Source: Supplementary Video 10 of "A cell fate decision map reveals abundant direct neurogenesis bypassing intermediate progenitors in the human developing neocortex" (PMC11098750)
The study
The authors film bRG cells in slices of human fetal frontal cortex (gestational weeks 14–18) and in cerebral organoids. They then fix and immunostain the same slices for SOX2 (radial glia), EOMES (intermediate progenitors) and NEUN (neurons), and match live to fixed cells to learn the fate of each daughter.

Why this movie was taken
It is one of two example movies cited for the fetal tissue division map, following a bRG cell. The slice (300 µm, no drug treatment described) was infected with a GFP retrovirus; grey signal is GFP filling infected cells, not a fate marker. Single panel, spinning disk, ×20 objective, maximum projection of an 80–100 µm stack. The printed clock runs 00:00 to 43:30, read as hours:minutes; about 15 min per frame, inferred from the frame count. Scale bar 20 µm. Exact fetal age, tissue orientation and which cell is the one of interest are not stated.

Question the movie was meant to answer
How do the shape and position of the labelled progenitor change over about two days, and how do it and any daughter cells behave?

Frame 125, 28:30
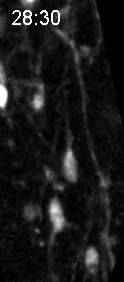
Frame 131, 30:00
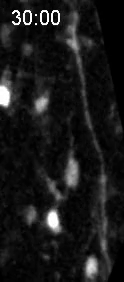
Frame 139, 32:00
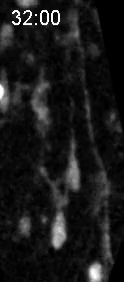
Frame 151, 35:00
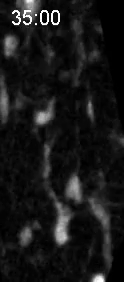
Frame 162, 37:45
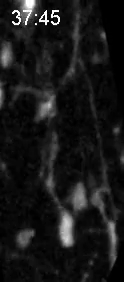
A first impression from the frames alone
The kinked fibre may be a descending process of the angular cell that touches the sister, then the process-inheriting daughter, then a dim neighbour. The notes leave the fibre's owner open between the sister and a dim neighbour. A third owner fits better in the sheets. The fibre resolves at 31:30-32:45, as the angular cell elongates downward. At 32:45 the fibre looks continuous from that cell to the sister, and at 42:00 its upper end again reaches the cell. Its lower end meets the sister (about 32:00-38:00), then curves to the base of the process-inheriting daughter (about 39:30-43:15), and the strand beside it reaches the dim neighbour (43:00-43:30). The fibre survives when the sister rounds up at 38:15-39:30, which would be odd for the sister's own process. Inference: another cell's exploratory or migrating process samples the fresh sibling pair. If so, the sister's 'held polarity' at 32:00-38:00 is partly a misreading. A gap below the angular cell in several frames, and the depth projection, keep this uncertain.

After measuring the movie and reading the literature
A third cell's fibre may touch newborn sister cells
In one movie of a human fetal brain slice, a kinked fibre that at first looks like part of a newborn stem cell later loosens from it and stays bright for about three hours, so it may belong to a third cell nearby, but its owner is not proven.

The test that would decide ownership, tracing the original z-stack or labelling one cell, cannot be run here. The test I could run on the angular cell came out weak: its link reaches 0.3 of shaft brightness in only 9 of 43 frames. What follows is one fibre in one division.

After the basal radial glial cell divides, a kinked fibre appears above the lower daughter (the sister) and is easily taken for that daughter's own process. It is visible from about 33:00 to the end. At first it is firmly joined to the sister: the link exceeds 0.3 in 20 of 21 frames at f143-163, and the mother's real process scores 0.42. As the sister moves and rounds up, the link falls, exceeding 0.3 in 3 of 14 frames at f172-185, while the shaft stays bright for about three hours. A process that outlasts its join is odd for the sister's own, so the first reader's doubt is sound. The break is not absolute: the late link (0.18-0.23) stays above background.

Three results count against the rest of the proposal. The fibre brightens from the sister end upward, while the angular cell's foot descends and retreats. A dark gap lies below the angular cell from f144. The daughter's link score does not rise when the fibre seems to reach her (0.42, then 0.30 and 0.25), so the handover rests on the eye and the fixed panel. The dim neighbour seems to have its own parallel strand.

The source paper has better evidence than the movie. Extended Data Fig. 5c is this same division after fixation. The sister is round with no visible process to the fibre. The fibre hangs from a swelling below the angular cell, tied by fine strands, and ends in a thick foot beside the process-inheriting daughter. Crossing strands leave room for a process passing behind. By eye the angular nucleus is SOX2+ and EOMES+ without NEUN; the authors do not score it. The passages read do not discuss the fibre.

I put a third-party fibre at about 70%, and the angular cell as its owner at about 40%. Contact, sampling and signalling are untested. None of three other fetal movies showed a clear change of partner, though two are full of crossing processes.

Intermediate progenitors touching dividing cells with long processes is known in mouse (PMC7159924). At best this adds one human case. The practical lesson is a caution: the sister's 'held polarity' at 32:00-38:00 should not be read from this fibre alone.

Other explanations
1. Process of another cell passing behind the angular cell (about 25%). For: crossing strands and an up-right continuation in the fixed panel, fork at f151-156, dim-neighbour brightness r 0.37. Against: the dim neighbour has its own parallel strand and a link above 0.3 in 1 of 43 frames.
2. The sister's own regrown process, later thinned, severed or hidden (about 20%). For: strong early link, bottom-up brightening, residual late link 0.18-0.23; the paper shows a sister regrowing a process in another case. Against: brightness kept after loosening, and a rounded sister without that process when fixed.
3. Two strands at different depths, an early sister process and a different later fibre (about 10%). For: two strands at f172-178. Against: the shaft is followed in one place throughout, which a projection cannot settle.
4. Process of the process-inheriting daughter (about 5%). For: link above 0.3 in 28 of 43 frames, though partly because the path runs close to the sister. Against: by eye the fibre precedes contact with it, and a gap is seen when fixed.

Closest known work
Nearest paper opened: PMC7159924 (by keyword), mouse dentate gyrus. Eomes/Tbr2+ intermediate progenitors extend long branching processes that contact many cells, including mitotic stem cells and progenitors; contacts are prolonged but probably transient. Same: a progenitor's process touching dividing or stem cells live. Differs: mouse, hippocampus, labelled owner. Left as new, if ownership held: one human fetal case of a fibre beside first one and then the other bRG sibling.
PMC8313239 (opened by keyword): intermediate progenitors as the main source of Delta-like signal to radial glia; multipolar cells extend and retract short processes. No such human case in the passages read.
Nelson et al. 2013, PMC3716275: not openable; known only by title and citation in the two papers above.
PMC11098750 (opened): the source; shows the fibre, does not interpret it.

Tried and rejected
Naming the owner by brightness matching: uninformative. Reading the swelling as a migrating neuron's soma: no nucleus seen in it, and the bright NEUN patch beside the shaft looks wider than the shaft (by eye). First path measure let sister and daughter routes pass through each other's soma; redone with masking and a positive control, which still does not separate the two siblings well. Reading the dim neighbour as a third contact of the same fibre: link weak and a parallel strand seen. Repeated frames as a cause: excluded after f11.

